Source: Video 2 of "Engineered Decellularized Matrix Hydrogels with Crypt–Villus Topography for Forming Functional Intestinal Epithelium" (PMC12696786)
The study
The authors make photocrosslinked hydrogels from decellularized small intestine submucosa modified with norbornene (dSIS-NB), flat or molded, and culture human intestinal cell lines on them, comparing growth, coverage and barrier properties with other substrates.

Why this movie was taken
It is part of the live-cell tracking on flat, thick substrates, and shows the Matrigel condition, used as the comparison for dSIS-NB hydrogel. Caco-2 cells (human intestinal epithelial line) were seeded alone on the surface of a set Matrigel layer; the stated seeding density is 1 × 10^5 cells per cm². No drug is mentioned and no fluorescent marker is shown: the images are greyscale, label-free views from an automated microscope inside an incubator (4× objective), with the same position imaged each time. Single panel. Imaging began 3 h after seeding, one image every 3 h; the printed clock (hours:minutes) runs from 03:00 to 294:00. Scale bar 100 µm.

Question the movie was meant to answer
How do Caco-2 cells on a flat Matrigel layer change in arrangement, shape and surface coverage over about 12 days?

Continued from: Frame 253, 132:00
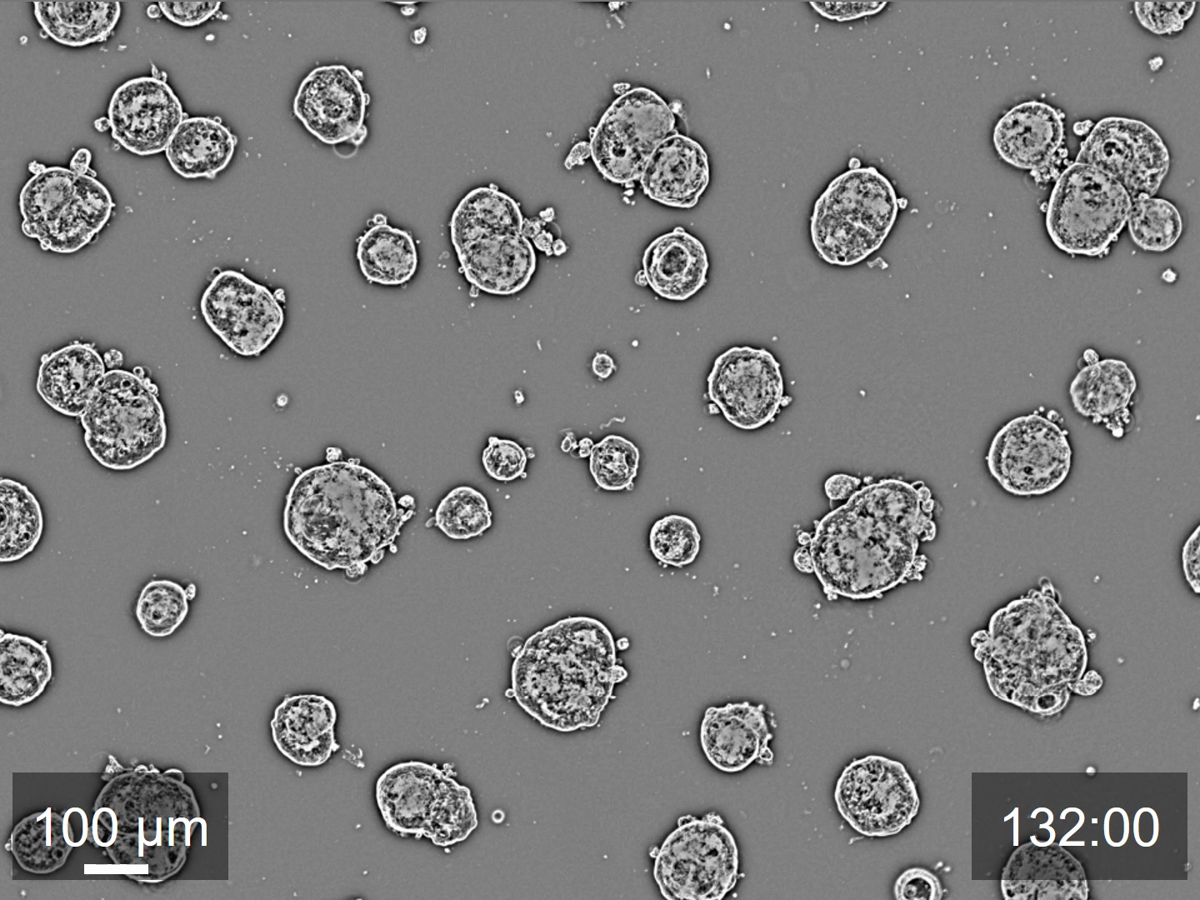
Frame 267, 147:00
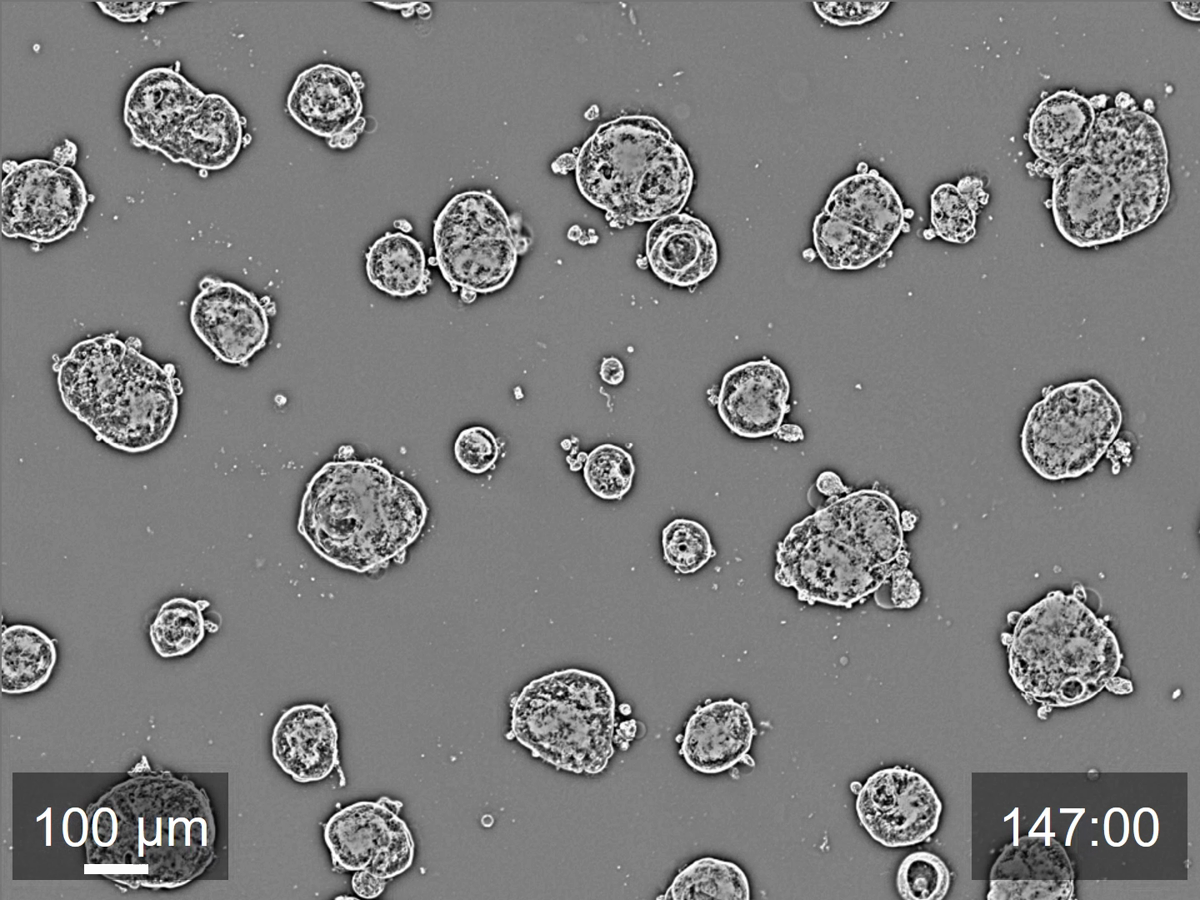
Fusion is still cutting the number of bodies, and sealing can be much faster than the early pairs suggested. The large body left of centre and its small neighbour close their last 60 µm of bare gel within 3 h. By 147 h they are one mass about 200 µm across, with a faint seam. At right, two colonies also meet by 135 h and form a smooth oval by 147 h, whereas the upper-left pair remains notched; junction age and partner size may set the pace. At upper right, the mass absorbs one small colony and contacts another.

The large left body's inner ring, on the side away from the newcomer, is still there at 138-147 h and now about 75 µm wide, so its blurring was not a loss. A cavity, fold or captured core remains possible. A ringed colony at upper centre keeps a distinct inner ring as it touches its neighbour. Nothing had yet fused with that side of it, making a lumen or cup-like fold more plausible there.

A small clump newly present on bare gel at upper right, absent at 138 h and there by 147 h, probably detached elsewhere and resettled. No sheet is forming.

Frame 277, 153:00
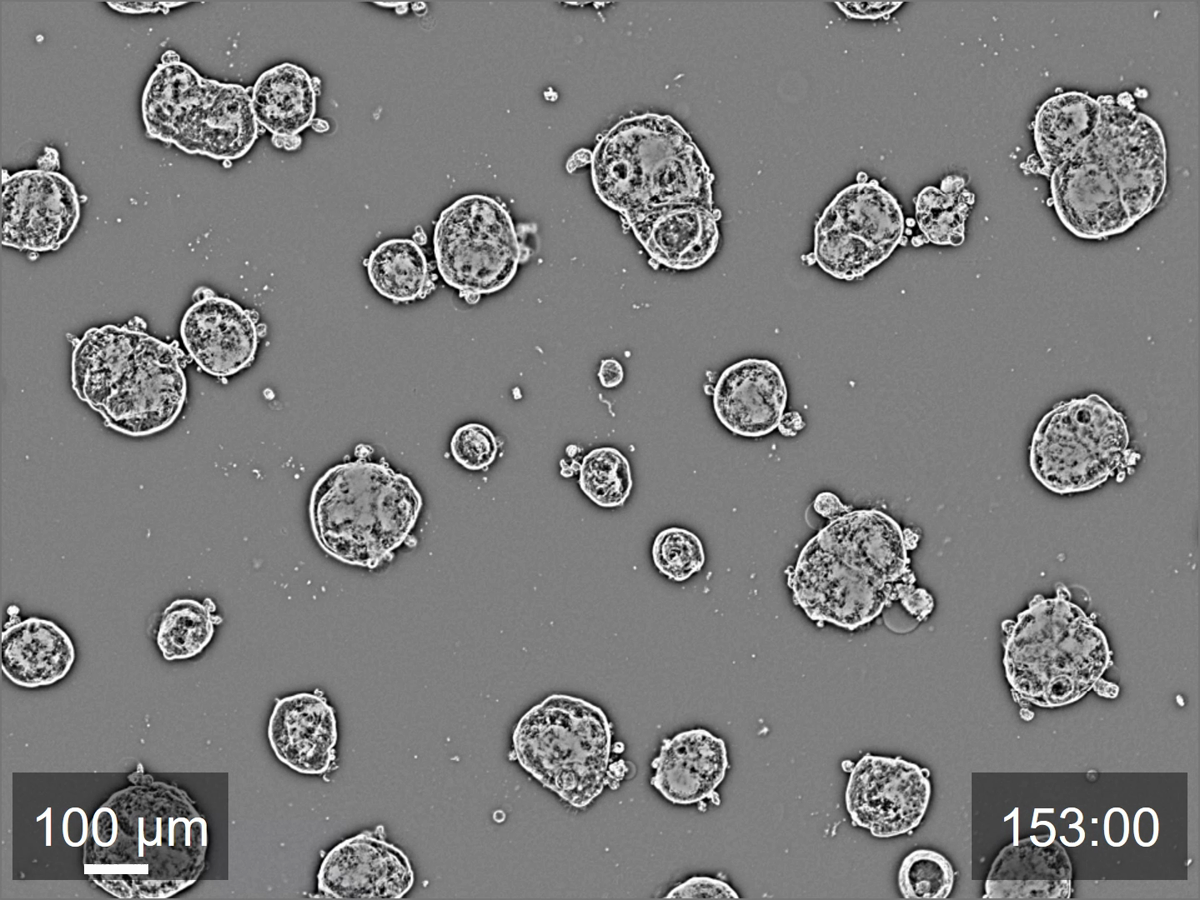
Colony convergence continues, with rounding compacting the merged bodies rather than spreading them. At upper left, the two-lobed mass and a single colony close about 65 µm of bare gel in 6 h and touch by 153 h. Just below, a large colony and its neighbour meet through small cells between them. No protrusions bridge these gaps, so pulling through the gel still fits.

The large body left of centre loses its two-lobed outline and narrows from about 200 to 170 µm. Edge tension is probably making it rounder and thicker, though height is unseen. The inner ring that had widened there since 102 h is lost as the body rounds, so it was not a stable lumen; a collapsed cavity or a captured core finally mixed in could explain that. At upper centre, the ringed colony now shares an outline with its neighbour but keeps both its ring and a seam, so a cavity or fold there has survived joining.

Beside the right-of-centre mass, a pale, thin-walled bubble enlarges next to an attached clump, probably a bleb from a dying cell, supporting loss at the rims.

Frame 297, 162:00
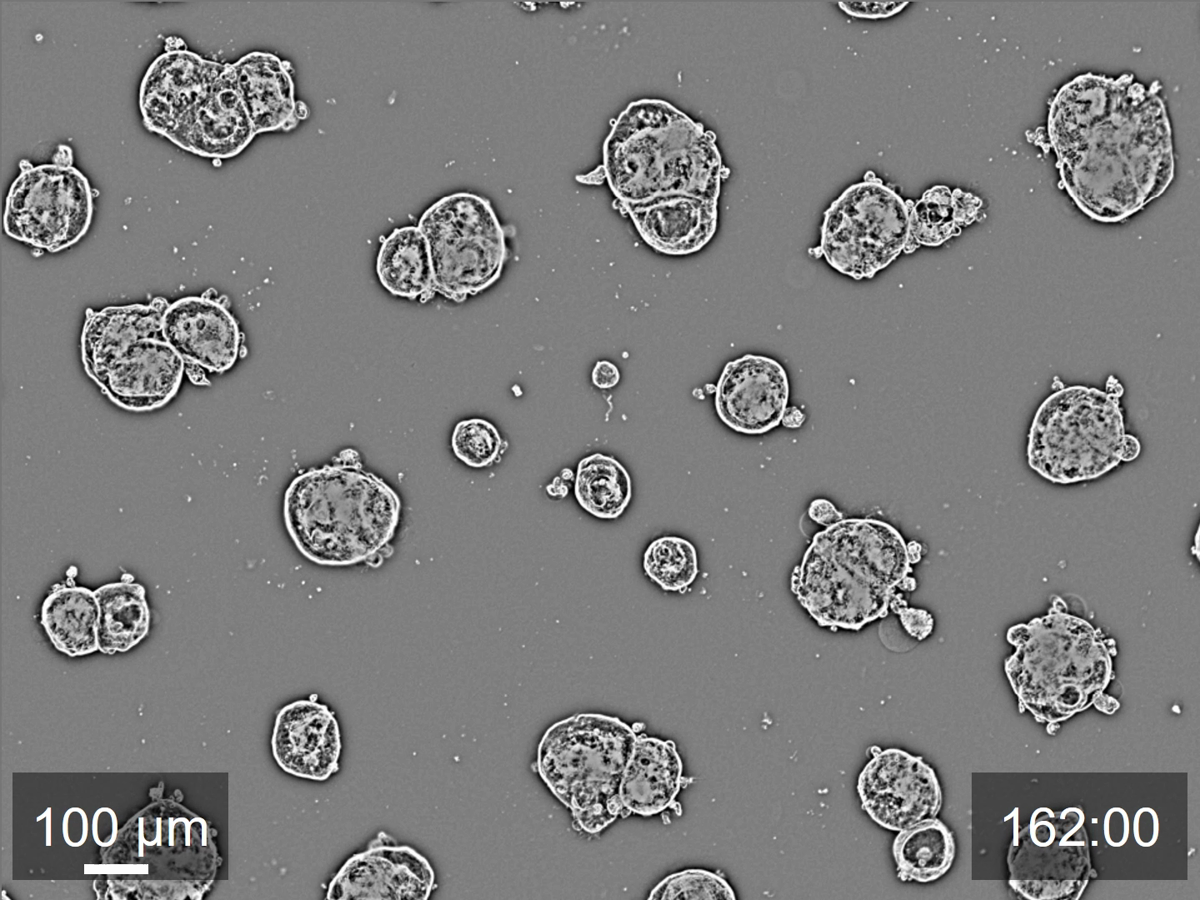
Several neighbouring pairs finish converging within 9 h, and attachment is followed quickly by widening contacts. At the left edge, two colonies close about 130 µm of bare gel between 153 and 159 h. The smaller moves about twice as far, as expected if both are pulled together and the smaller has less hold on the gel, and by 162 h they share a nearly flat interface. Below centre, a 65 µm gap closes and a seamed body forms. The pairs at upper left and just below it are joined too, probably as E-cadherin contacts spread along the touching faces.

Older unions relax meanwhile: the upper-right mass loses its lobes and most of its seams, becoming a smooth oval. In the upper-centre pair both the seam and the smaller partner's inner ring stay distinct, so a cavity or fold there has now lasted through more than 9 h of shared outline. At lower right, a small, thick-rimmed body, perhaps a hollow cyst, now touches a colony. Small isolated colonies hardly change.

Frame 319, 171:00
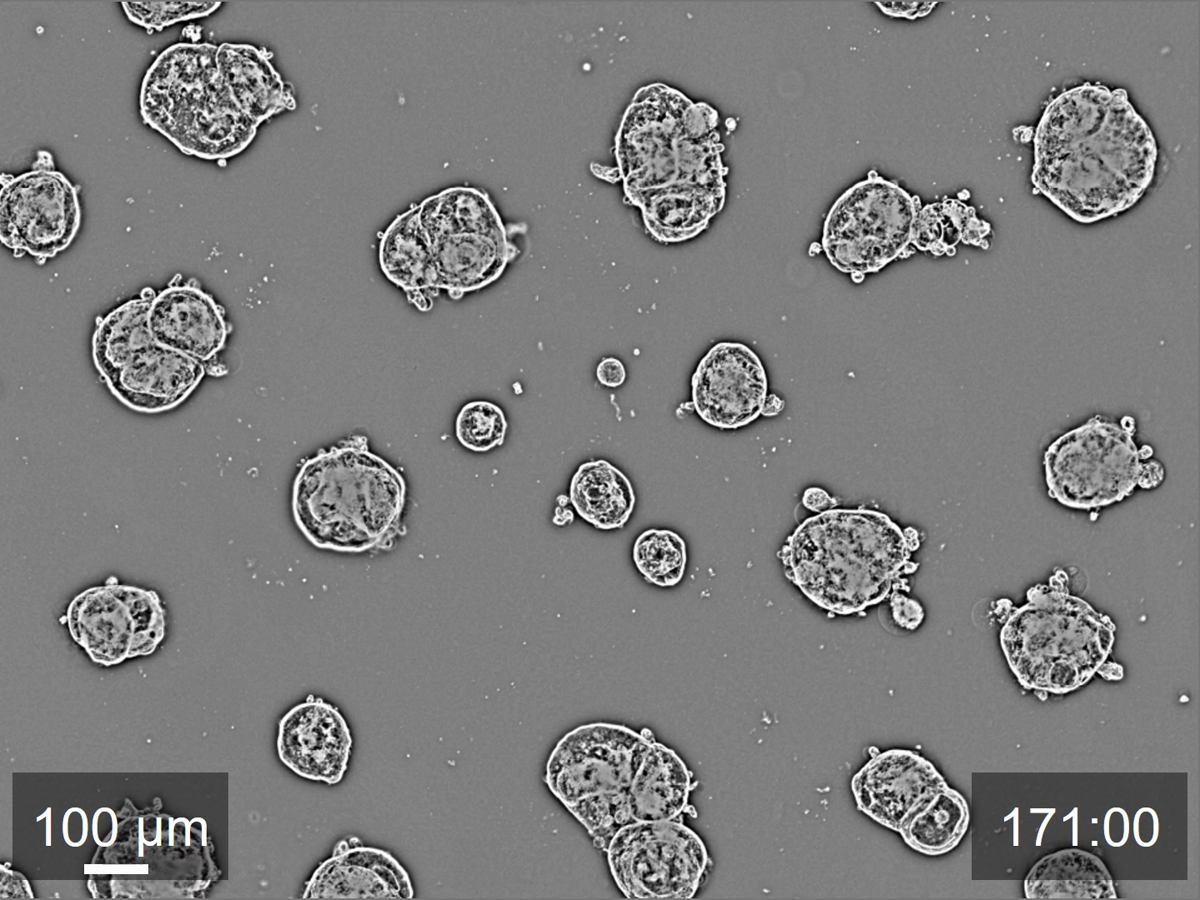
The newest unions are shortening and rounding, while separate colonies keep converging. At the left edge, the pair that met by 159 h contracts from about 170 to 155 µm and becomes one lumpy body, far faster than the early upper-left pair, so partner size probably matters. The mass right of centre loses its seam, and the upper-right mass approaches a circle. Below centre, another colony crosses roughly 65 µm of bare gel between 165 and 171 h and already shares a broad interface. At right, two colonies both move toward each other and shorten their gap by about 70 µm, as mutual pulling through the gel would predict.

At lower right, the thick-rimmed body flattens against its partner under a shared outline but keeps its rim and central spot; a deformable hollow cyst remains plausible. In the upper-centre pair, the smaller partner's ring blurs into a patchy area, though the curved seam can still be followed; that weakens the cavity reading, but focus could contribute. A smooth bleb-like swelling now sits on that body. Matrigel remains mostly bare.

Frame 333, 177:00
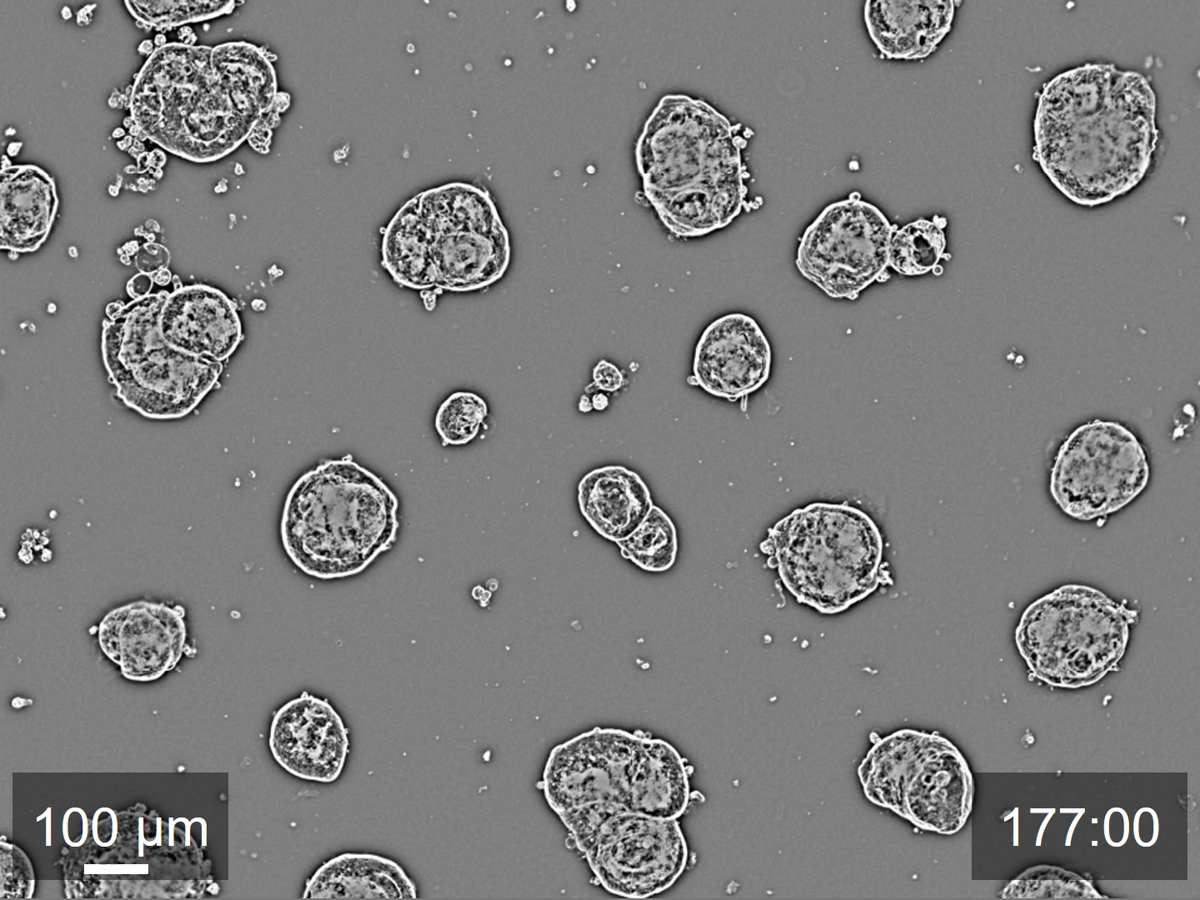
The colonies have shed most of their loosely held rim cells, and many of these appear to have resettled elsewhere. By 174 h the fringes thin on several colonies at once while new clumps appear on bare gel and around the upper-left mass. This repeats the 105 h event and strengthens the case for fluid disturbance, probably a medium change. Thin-walled bubbles land near the colony below that mass and touch it by 177 h, so some rim cells are captured, probably dying, rather than shed locally. The upper-centre swelling also disappears, fitting a bleb or loose cell better than a stable cavity. The inner curve in that body's smaller lobe is distinct again by 174 h, so its earlier blurring was temporary and a fold or cavity stays possible.

Cohesive fusion continues regardless. Two small central colonies close about 40 µm and touch by 174 h, then broaden their interface by 177 h. At lower right the notch vanishes, although the partner's inner boundary persists. Below centre, the waist between joined bodies widens. At upper right, an attached clump compacts around a clear space, either a vacuole or a small lumen. No colony is spreading into a sheet.

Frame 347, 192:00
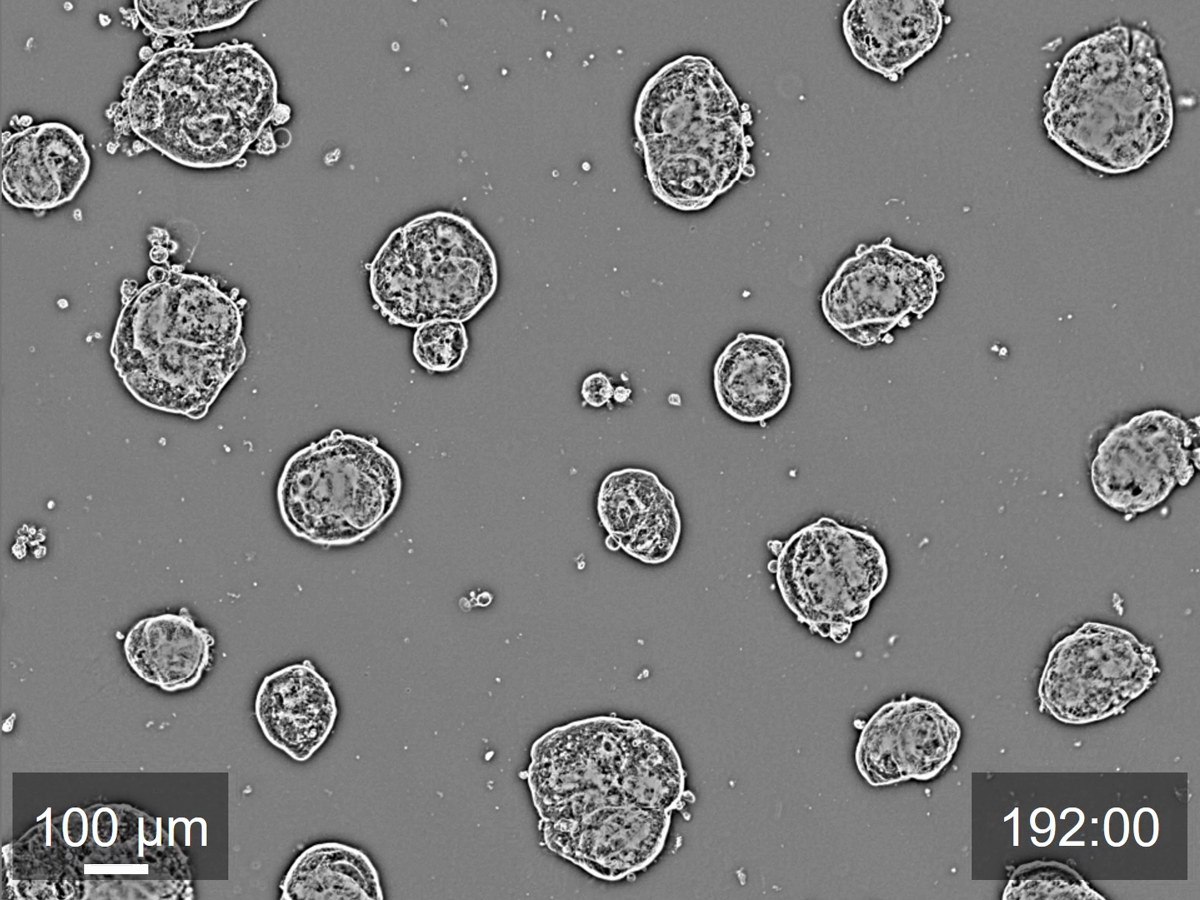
The colonies keep pulling together and turning recent contacts into single rounded bodies. Left of the midline, a small isolated colony and a larger one above it close roughly 135 µm of bare gel and touch by 192 h. The smaller travels more than twice as far, again fitting weaker anchorage under mutual pull. The two small central colonies start losing their notch by 180 h and form one oval by 192 h, so small partners remodel quickly. In the large mass below centre, the waist fills out but a seam persists, suggesting that edge tension smooths the outline before cells rearrange across the old interface.

The clump with the clear space, beside the upper-right colony, is still distinct at 180 h; by 192 h it is drawn into an oval and the space is no longer visible. That argues against a stable lumen, though collapse, burial or focus could hide one. Isolated colonies barely widen, so merging still dominates and most Matrigel stays bare.

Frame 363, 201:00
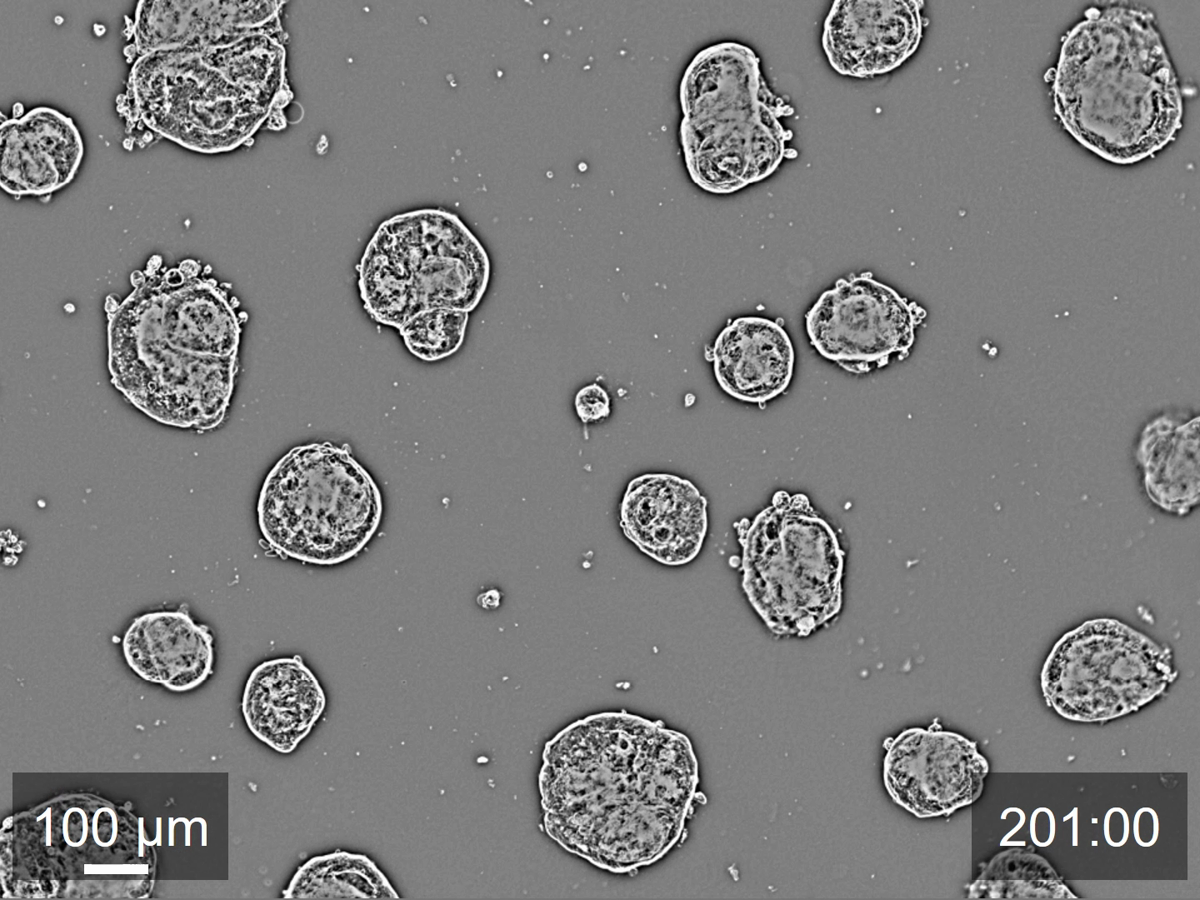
The colonies are still converging, while existing contacts broaden and relax. Left of the midline, the contact between the newly met pair widens from about 60 to 100 µm and the small partner flattens into a lobe, as expected if spreading E-cadherin contacts draw the faces together. At upper left, the big colonies formerly bridged by small cells now share a broad seam. The mass below centre nearly loses its seam and becomes a circle about 250 µm across.

Right of centre, two bodies shorten their gap from about 150 to 55 µm, but the larger moves farther, so size alone doesn't set mobility; local grip or pull from other colonies probably matters. Meanwhile, the right-edge colony moves away from them, and nearby debris shifts unevenly, suggesting local gel strain.

The upper-centre body deepens its waist instead of rounding, perhaps from uneven tension or turning. Most Matrigel stays bare.

